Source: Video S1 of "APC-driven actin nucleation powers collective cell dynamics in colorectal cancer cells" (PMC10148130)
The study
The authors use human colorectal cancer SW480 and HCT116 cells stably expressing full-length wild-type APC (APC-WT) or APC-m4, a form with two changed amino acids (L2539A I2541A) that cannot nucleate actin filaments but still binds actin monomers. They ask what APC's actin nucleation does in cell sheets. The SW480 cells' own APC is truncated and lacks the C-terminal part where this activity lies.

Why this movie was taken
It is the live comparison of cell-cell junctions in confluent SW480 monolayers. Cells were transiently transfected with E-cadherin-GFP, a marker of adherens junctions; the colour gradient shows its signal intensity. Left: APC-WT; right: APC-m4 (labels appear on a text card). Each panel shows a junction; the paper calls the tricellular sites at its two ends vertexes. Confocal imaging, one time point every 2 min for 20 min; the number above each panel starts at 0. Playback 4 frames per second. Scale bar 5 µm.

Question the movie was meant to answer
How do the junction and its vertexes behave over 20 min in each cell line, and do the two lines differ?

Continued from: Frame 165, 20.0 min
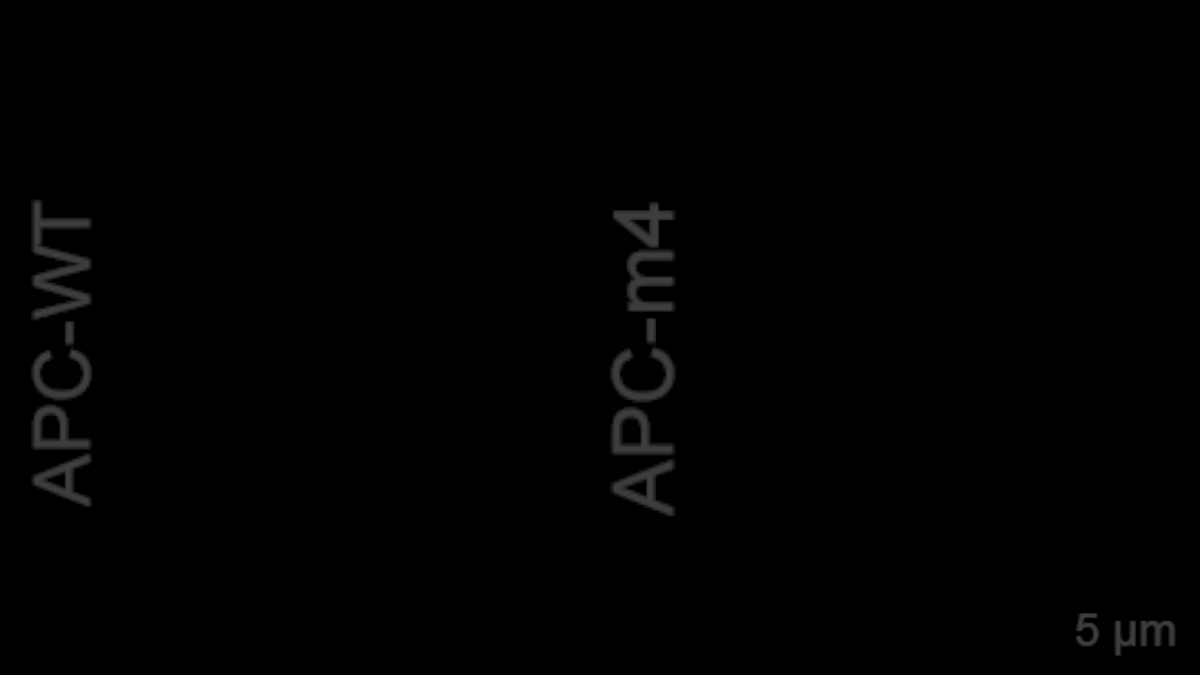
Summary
E-cadherin joins SW480 cells along shared contacts, and catenins link it to actin. At a vertex several junctions pull on one point, so it stays put only if those forces balance and its adhesion is anchored. APC-WT can nucleate actin there; APC-m4 cannot.

Both pairs began with continuous, nearly straight contacts rich in E-cadherin. The first APC-m4 displacement, at 2 min, was largely a shift of the whole field. From then on its two ends moved independently. The lower vertex opened around an E-cadherin-poor arch at 4–6 min, narrowed by 14 min and reopened by 16–18 min; the upper vertex opened briefly at 8 min, its fork sank from 10 min to its deepest at 16–18 min, and it filled into a dim triangle by 20 min. The APC-m4 contact lengthened to about 18 µm at 10 min and shortened to about 15 µm at 18 min. The APC-WT contact stayed 13.5–14.3 µm long but swayed sideways by about 1 µm, with strong E-cadherin at both vertexes. Neither contact broke. APC-made actin may anchor vertexes, but actin and force were not imaged.

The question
The movie answers this partly. These two junctions behave differently. The APC-m4 vertexes open, reverse direction and split (4–8, 14 and 16–20 min), and the contact's length swings by almost 3 µm; the APC-WT vertexes stay closed and E-cadherin-rich, and the length varies by about 0.8 µm. Displacement separates them less well: the APC-WT upper vertex also ends about 1 µm from its start, reverses part of its path and makes a 0.9 µm step at the end. E-cadherin-GFP brightness falls by roughly three-quarters across the whole APC-m4 field and by under half in APC-WT, so the dimming is not specific to vertexes and bleaching, focus and reporter level could affect it; they explain the repeated reshaping less well. Junction length also fluctuates in normal epithelia (PMC5703647), so whether the two lines differ in general cannot be judged from one junction each.

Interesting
1. The APC-m4 lower vertex opens, partly closes and reopens. The first opening widened outward, whereas the second climbed into the contact, so the cell below may be pushing its tip between the pair only in the second, or a real gap may form at the tricellular site. The opening is clear; its cause is uncertain. Z-stacks with a membrane dye, a tricellular marker such as angulin-1 and a fluorescent dextran leak test would separate these.

2. The APC-WT upper vertex begins elongated, with arms joining about 2 µm apart and a short stub rising from the outer site; the stub is gone by 16–18 min and the arms form one compact Y. Two nearby three-cell sites may have merged, which would mean E-cadherin-rich vertexes can still remodel. Confidence is low, because tilted or fading membrane could look similar. Volumetric imaging with each cell's membrane labelled would test it.

3. E-cadherin becomes concentrated locally: mid-contact and at both vertexes in APC-WT, just above the lower vertex in APC-m4. Clusters may flow along the junction or survive where turnover is slower. In fly embryos, vertex E-cadherin accumulates and disperses in cycles, and its peaks coincide with stable junction length (PMC6037471), which would fit the steadier APC-WT contact. The pattern is fairly clear, the mechanism unknown. Photoconverting E-cadherin at a vertex, with actin imaged and endocytosis blocked, would distinguish flow from turnover.

